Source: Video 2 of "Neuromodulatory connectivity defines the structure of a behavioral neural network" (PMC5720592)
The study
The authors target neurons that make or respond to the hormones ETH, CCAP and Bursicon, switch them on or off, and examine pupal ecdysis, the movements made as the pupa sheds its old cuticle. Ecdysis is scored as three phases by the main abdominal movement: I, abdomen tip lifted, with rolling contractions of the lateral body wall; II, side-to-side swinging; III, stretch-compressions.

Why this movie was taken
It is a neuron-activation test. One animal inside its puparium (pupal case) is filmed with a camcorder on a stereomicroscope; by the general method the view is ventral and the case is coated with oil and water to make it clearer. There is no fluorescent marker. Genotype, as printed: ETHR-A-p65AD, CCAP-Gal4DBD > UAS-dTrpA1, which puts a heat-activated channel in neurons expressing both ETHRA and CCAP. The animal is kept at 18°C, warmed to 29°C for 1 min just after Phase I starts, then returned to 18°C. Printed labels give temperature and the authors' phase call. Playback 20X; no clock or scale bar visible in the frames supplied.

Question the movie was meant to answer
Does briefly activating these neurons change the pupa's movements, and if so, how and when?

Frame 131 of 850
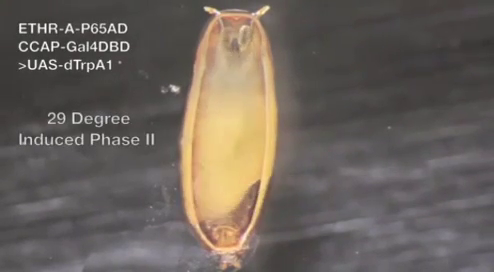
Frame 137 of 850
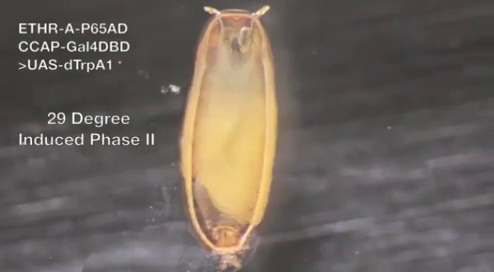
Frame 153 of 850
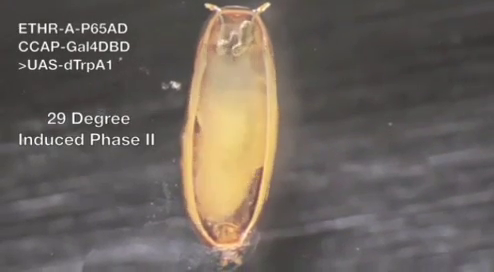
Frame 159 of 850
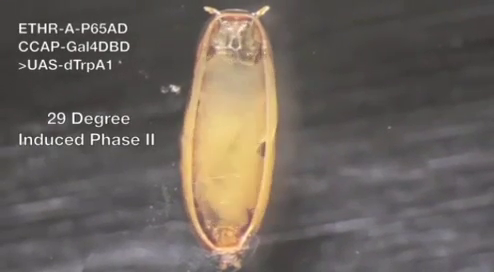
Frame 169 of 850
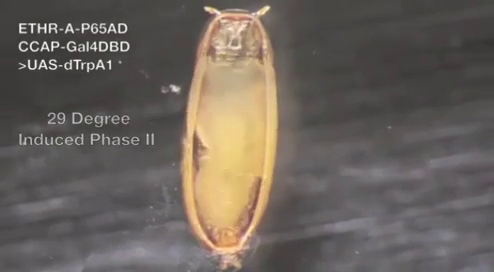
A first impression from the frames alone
A brief heat label is followed by Phase II swinging that runs to the end of the movie. Seen: swinging starts as the 29°C label appears, the larval mouth skeleton is cast out at about 179-185, and bends continue at 18°C to the last frame, more than ten times the length of the heat label. Inference: ETHRA/CCAP neuron firing may act as a trigger that tips the circuit into a lasting state, not as a drive needed throughout. Because Phase I had already begun, natural ETH may be what holds the state. Lingering peptides or a self-sustaining circuit would look the same here.

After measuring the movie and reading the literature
Brief neuron activation starts long-lasting pupal swinging
Warming a fly pupa for about a minute to switch on a small set of hormone neurons starts the side-to-side shedding movements early, and they go on long after cooling; the authors already report and plot this, with heated controls.

What is missing comes first. No movie here pulses a pupa without ETH, or records or silences the neurons after cooling. The claim that their firing is not needed afterwards is therefore untested.

The observation holds in the one pulsed animal filmed. Before warming, the pupa shows small side-wall movements, and its abdomen tip is strongly lifted from frame 109. As the 29°C label fades in, the abdomen begins large left-right bends, first seen at frames 125-133. Movement over the body rises about threefold while the background stays flat. The larval mouth skeleton comes away at about frames 179-185. Bends continue at 18°C to the end, about thirteen label-lengths later. They slow about 2.7-fold, and after about frame 700 they are weaker and mixed with symmetric shortening. The bend measure also flags frame 99, before heat; the pictures show a side-wall bulge, not a swing.

The slowing looks at least partly normal. Two of two unpulsed animals measured also slow: the Video 3 control about threefold, the Video 1 animal about 1.6-fold with partial recovery. Another paper says swings slow after head eversion. Cooling may contribute.

The main finding is the authors' own. They write that Phase II followed by Phase III occurred whether activation was sustained or lasted 1 min, citing this movie. Fig. 1C plots it with the control the reader asked for: heated no-driver animals (n=5) stay in Phase I for about 17 min on average, driver animals (n=6) about 1 min (genotype). Heat alone or a chance early switch is unlikely.

The interpretation is partly supported. A short pulse is enough to start lasting Phase II once Phase I has begun. An earlier study gives something close to the proposed test: when CCAP neurons were activated before natural ecdysis and activation then ended, swinging lasted only 1-3 min more, and the natural sequence ran from its start. Its method differed (TRPM8, cooling, 10 min, no puparium), so it suggests, without proving, that the trigger needs the hormonal setting to hold. ETH/EH feedback and lingering peptide remain open.

One feature is plotted but not discussed in the passages I read. In Fig. 1C early-triggered animals swing longer (about 59 versus 45 min on average), yet both groups end Phase II at about 60-62 min. Start and end might be timed separately. These are means of five and six animals with wide spreads, and the movie ends too early to bear on it.

Verdict: real, and already reported by the authors. The useful next test is the same pulse without ETH, comparing when Phase II ends.

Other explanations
Rivals 3-5 are mechanisms and can overlap with the favoured one.
1. Heat alone speeds the switch: about 0.02. Against: heated no-driver controls, n=5, keep a 17-min mean Phase I (genotype).
2. A naturally short Phase I in the filmed animal: about 0.03. For: one animal, with strong tip lift only 16 frames before bends, and no unheated sibling on film. Against: group means 1.3 versus 17 min, n=6 and 5.
3. Self-sustaining circuit needing neither ETH nor further firing: about 0.15. For: swinging persists after cooling. Against: 1-3 min persistence when activation preceded natural ETH.
4. Lingering CCAP/bursicon from the pulse alone: about 0.2. For: the authors suggest falling peptide levels explain late mixed activity. Against: the same 1-3 min result.
5. The pulse provokes extra ETH/EH release by positive feedback: about 0.2. Kim 2015 offers it for the full sequence after activation. Not measured.
6. Cooling is the main cause of the slowing swings: about 0.2. For: swing frequency is lower at 18°C than 24°C, and slowing here (2.7-fold) exceeds that in Video 1 (1.6-fold). Against: the unpulsed Video 3 control slows about as much (3-fold), fast swings last about 60 frames past the label, and slowing after head eversion is described elsewhere.

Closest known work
Nearest: PMC5720592 (source, opened): the same experiment, plotted, with heated controls. Nothing in the reader's observation is new beyond it.
PMC4581697 (Kim 2015, opened): same - activating CCAP or CAMB neurons (TRPM8) starts swinging and head eversion. Different - given before natural ecdysis, for 10 min; swinging continued 1-3 min after activation stopped, then the whole natural sequence followed. Offers ETH/EH feedback or post-inhibitory rebound.
PMC8331185 (Elliott 2021, opened in part): initial swings are rapid and slow after head eversion, crediting Kim 2006; no pulse in the passages read.
PMC8716061 (opened in part): swing periods in natural ecdysis (45.7 s in intact pupae, slower cycles later); discusses continuous control by CCAP neurons; no pulse in the passages read.
PMC5158135 (Mena 2016, opened in part): CCAP neuron responses depend on ETH and on other ETH targets; no pulse in the passages read.
Left as possibly new: only the undiscussed match in Phase II end times, which is already drawn in Fig. 1C.

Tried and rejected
Duplicate-frame or camera-jolt artefact: rejected for the onset. The jolts at frames 83 and 153 are 70 frames apart, about 56 s if 25 fps at 20X, and might mark handling at heat on and off; an unproved guess. Pre-heat peak at frame 99: checked and not a swing. Slowing as a new after-effect of cooling: not pursued. Median peak intervals, early then later, from a check: Video 1, 25 frames (791-971) then 40 (1006-1311), falling back to about 30 by 1600-1830; Video 3 control, 28 (2402-2570) then about 84. Thus my first draft's 'about 4-fold' slowing here was too large, and Video 1 slows less and partly recovers. Those movies keep only every 5th or 7th frame, so their fastest swings may be undercounted. Exact real times: frame rate not given. Searches for another brief pulse outlasted by pupal swinging returned only the papers listed.

